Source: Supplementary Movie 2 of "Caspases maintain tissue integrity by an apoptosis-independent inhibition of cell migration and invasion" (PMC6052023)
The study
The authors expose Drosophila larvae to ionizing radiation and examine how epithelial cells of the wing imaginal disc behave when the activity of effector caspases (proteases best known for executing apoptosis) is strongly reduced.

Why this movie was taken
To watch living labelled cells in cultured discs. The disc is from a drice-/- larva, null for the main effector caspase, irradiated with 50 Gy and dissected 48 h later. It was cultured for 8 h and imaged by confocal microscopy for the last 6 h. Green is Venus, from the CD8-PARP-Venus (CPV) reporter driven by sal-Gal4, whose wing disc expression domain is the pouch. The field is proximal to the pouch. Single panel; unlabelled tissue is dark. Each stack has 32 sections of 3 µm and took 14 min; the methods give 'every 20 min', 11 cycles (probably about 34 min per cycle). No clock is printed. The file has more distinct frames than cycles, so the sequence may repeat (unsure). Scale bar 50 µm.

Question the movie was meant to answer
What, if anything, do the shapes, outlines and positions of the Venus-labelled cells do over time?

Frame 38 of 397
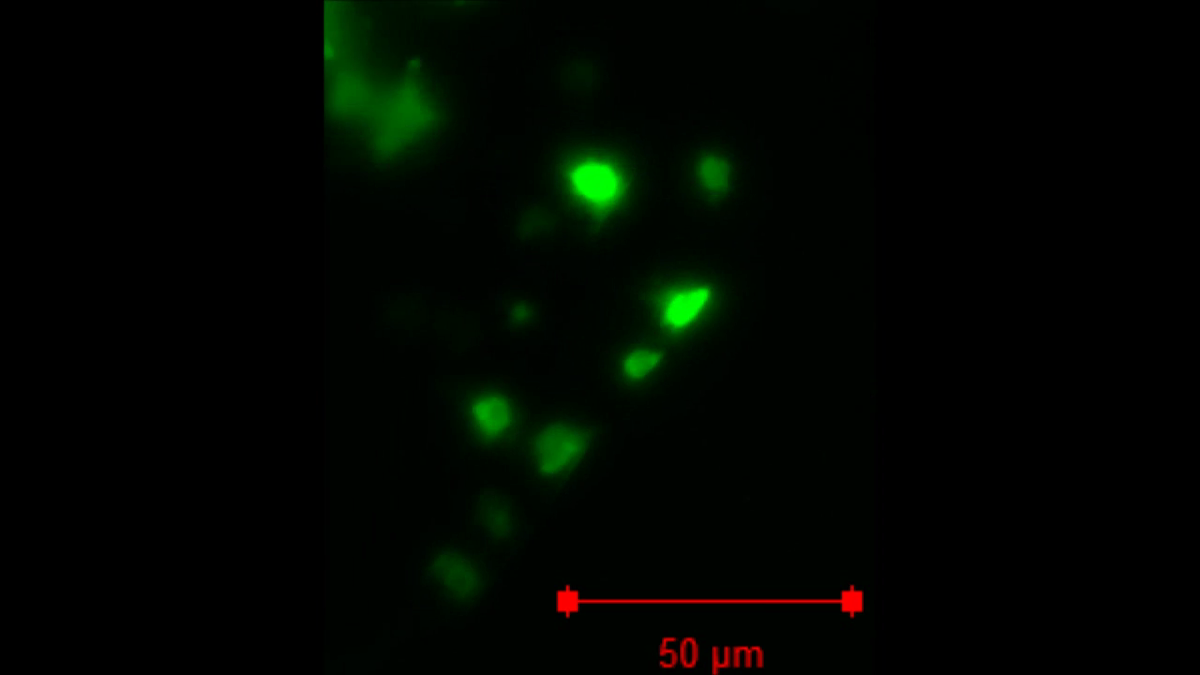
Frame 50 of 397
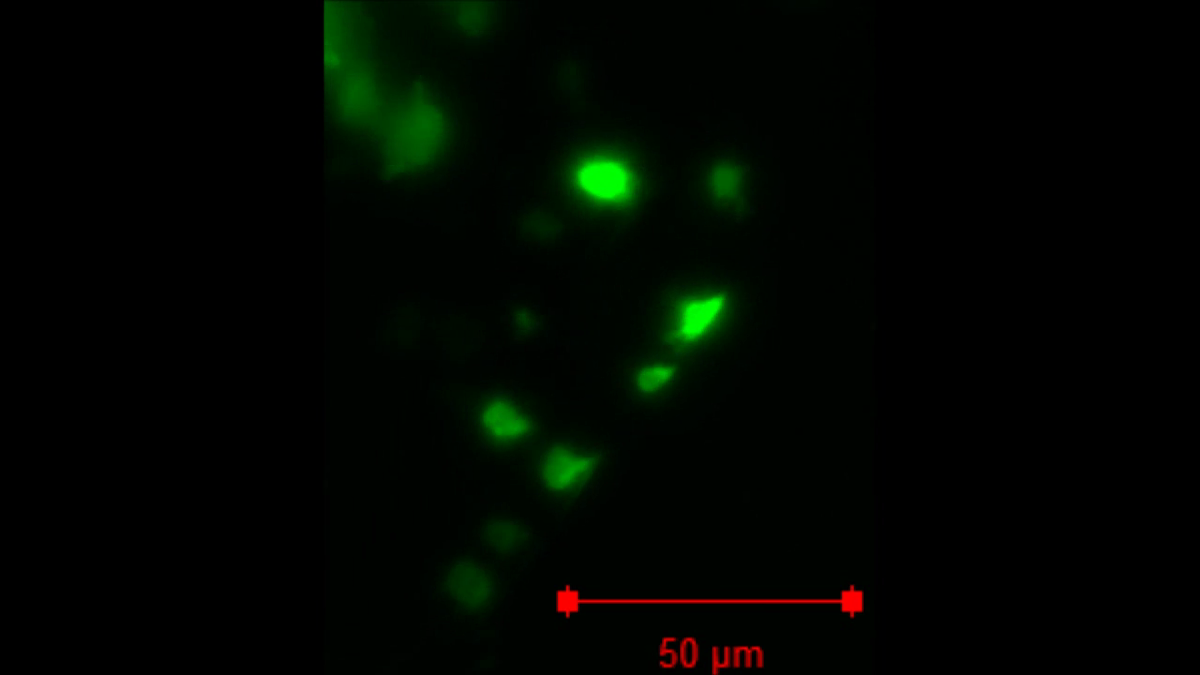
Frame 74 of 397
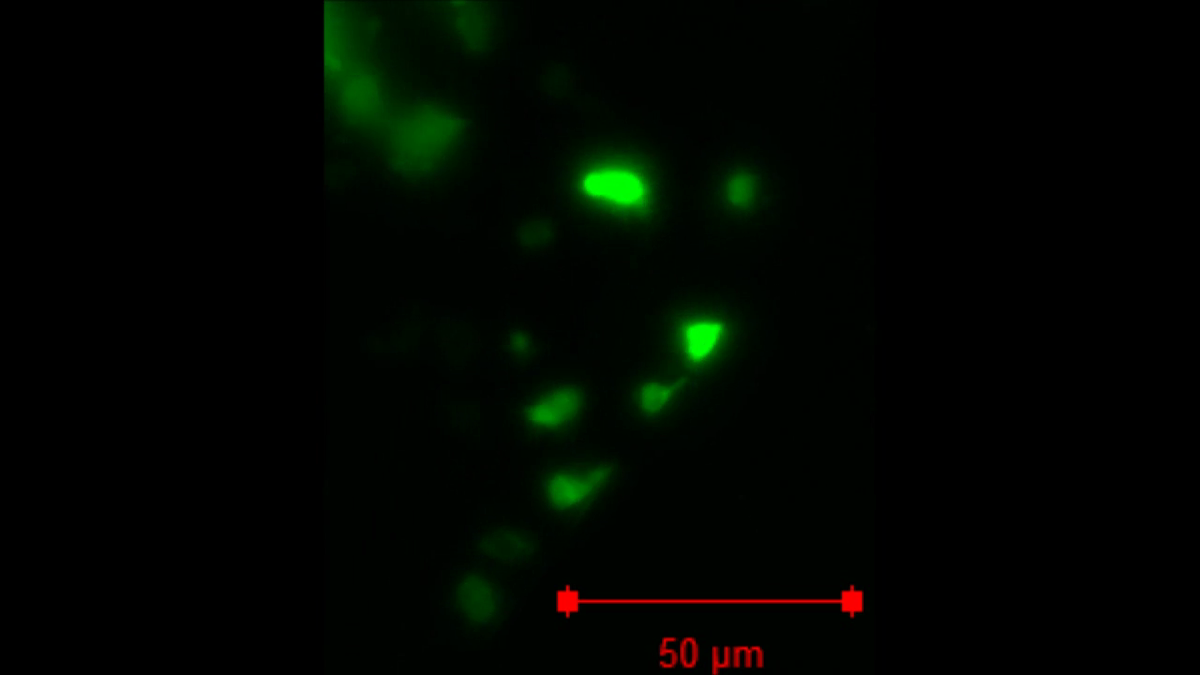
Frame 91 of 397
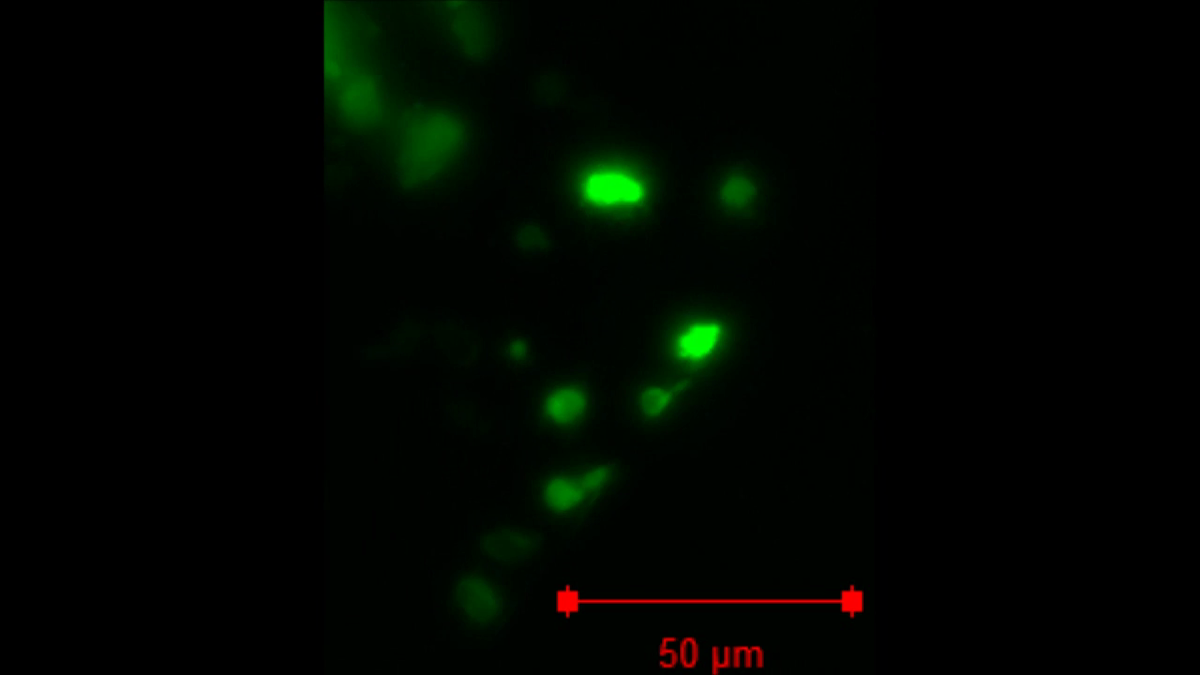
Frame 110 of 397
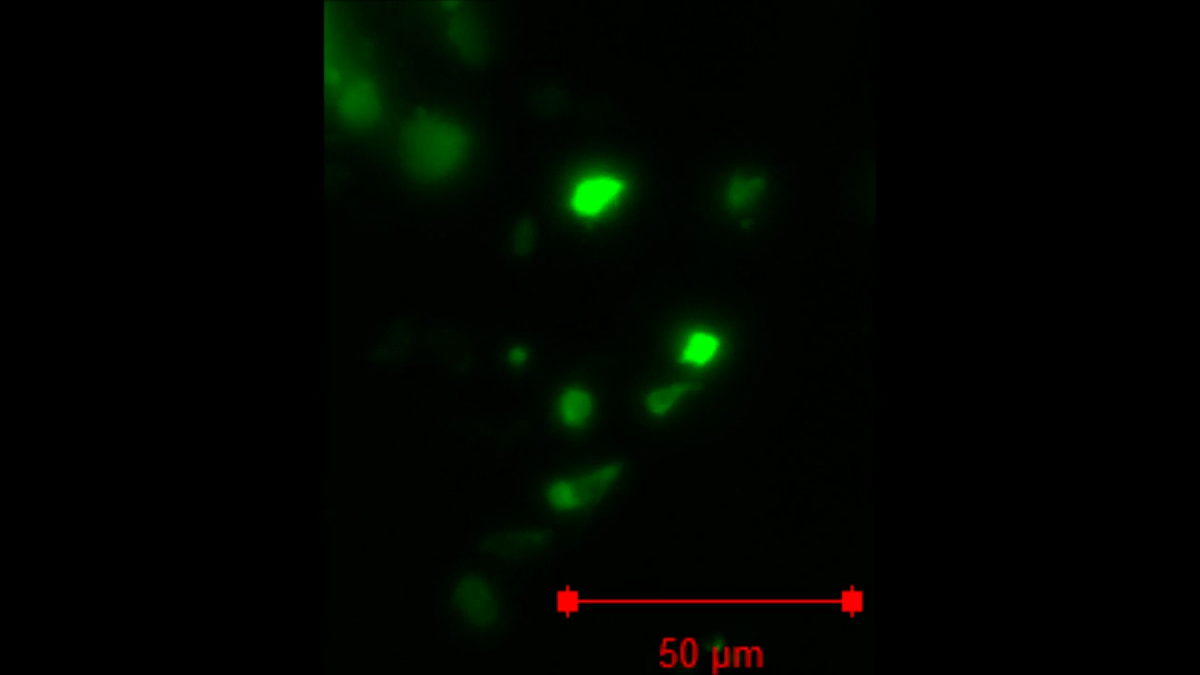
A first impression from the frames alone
One survivor leaves its partner in a single burst, then rounds up and slows. Seen: relative to nearby labelled cells this cell takes a different course, turns irregular, elongates roughly along its path, draws in its rear and becomes round by frame 91. Over the movie it ends about 15 µm from where shared drift would have put it, whereas its partner stays with the drifting group. Inference: one cycle of frontal extension and rear contraction, as in intermittent crawling of a cell that has left the junctional epithelium. Known from other work: undead disc cells can sustain JNK signalling, which can promote motility. It rests on one cell, and active pushing by unlabelled neighbours is possible.

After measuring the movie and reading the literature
One irradiated cell moves, then rounds up
In an irradiated fly wing disc lacking its main cell-death enzyme, 1 of 9 tracked cells slid about 12 micrometres past its neighbours in about three imaging intervals, lengthening and then becoming round and still; what drove it was not tested.

What cannot be tested comes first. The movie is a 2D projection with no marker for unlabelled tissue, about half an hour between images and no control movie. It cannot show that a cell drives itself, nor that it moves intermittently. What follows is one event in 1 of 9 tracked cells, not repeated in the 1 other movie opened.

Irradiated wing disc cells lacking the effector caspase Drice survive, leave the epithelium and spread. The first reader singled out one such cell. The file is 11 time points looped three times. Early motion is mostly common drift that fades. After removing it, this cell ends 15 µm (median drift) or 17 µm (affine) from its expected place. No other cell exceeds 7 µm under the affine fit, and changing the reference cells leaves 12-21 µm. Most movement falls in three steps, frames 50 to 90: 4.2, 5.5 and 2.4 µm, against 0.6-1.6 before and 0.4-1.1 after. A single 4.2 µm step also occurs in one other cell, so it is the run of steps that stands out.

The cell lengthens from aspect ratio 1.1 to 1.7 and returns to 1.2; its front leads slightly and its rear catches up. The change is under 2 µm, and its axis fits the path well at frame 74 but only roughly at 62.

Corrections: it does not leave its partner in the burst. Their distance had reached 13.7 µm by frame 26 and hardly changed while the cell slid past. Its halt coincides with stillness of the whole field, so stopping may be shared.

Active crawling is my best explanation (about 55%). For it: the burst comes as drift dies, labelled cells on several sides do not follow, and a faint patch behind falls away from it. Against it: that patch also shifts somewhat, and two neighbours elongate along a similar axis without travelling, so local strain or a push by unlabelled cells (about 30%) or depth effects (about 12%) remain.

The paper reports rounded cells with dynamic protrusions, individual migration and Rho GTPase dependence; I found no tracks or speeds in the parts read. Figs 1, 5, 6 and 7 were not opened. It finds JNK dispensable, against the first reader's driver. Alternating runs and pauses are known in fly fat body cells and zebrafish progenitors. This adds one cell's track. Many cells tracked in 3D every 1-3 min with a membrane marker would decide it.

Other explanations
1. Passive push or pull by unlabelled tissue, including elastic release after detachment (about 30%). For: neighbours lengthen along a similar axis at 62-126, suggesting shared strain or a shared track; the faint patch also moved some; single event followed by rest. Against: labelled cells on several sides do not follow; affine strain fitted to the others misses by 17 µm.
2. Projection or tilt with the cell at another depth (about 12%). For: 2D only, no z data. Against: motion peaks after global drift fades; peak intensity fairly stable at 156, 141, 126, 138, 139.
3. Tracking, loop or display artefact (about 3%). Against: seen by eye in each cycle, unsaturated, loop seams excluded.
Separate caveat on 'slows': the whole field becomes still at the same time (drift 0.3-0.4 µm per cycle), so the halt may be shared, from ageing culture or settling. The partner and small cell still reshape after frame 90.

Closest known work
NEAREST: PMC6052023 (source; opened, passages): same cells, rounded shape, protrusions, individual migration. Left as new: only the drift-corrected track and its time course for one cell.
PMC12148041 (opened, passages): fly fat body cells alternate slow and fast phases; model of elongation with propulsion, then rear retraction with rounding. Same shape logic; differs in cell type, about 3 µm/min, swimming, actin waves imaged.
PMC5010735 (opened, passages): zebrafish mesendoderm run and tumble phases, many cells, 1.5 min intervals.
PMC8260996 and PMC10110502 (opened, passages): zebrafish germ cells, tumbling and repolarization.
PMC4322970 (opened, passages): Omb/TBX2-driven single-cell migration in wing disc, JNK-independent; says it lacked live imaging; cells kept normal shape.
PMC5042436 (opened, passages): ex vivo disc imaging with migrating glia.
PMC9519887 (abstract only): live border cell delamination.
Rudrapatna et al. 2013 is known only through the source supplement; my search did not return it.

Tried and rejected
First automatic tracker lost a faint cell and crashed; replaced by hand-seeded watershed, so seeds were chosen by eye. Median drift alone made the bright and dot cells look deviant; an affine fit reduces them to 1.4 and 4.1 µm but not the target cell. A mirror subtraction for the trailing patch picked up the cell's own flank; replaced by a log high-pass centroid, biased by halo at f50 and ambiguous in the last two cycles. Movie 1 tracking worked only after detachment; its last point merged with other cells. My first report gave the axis agreement as within 7° for both frames; it is 4° and about 21°. Ten searches found no direct report of this event.

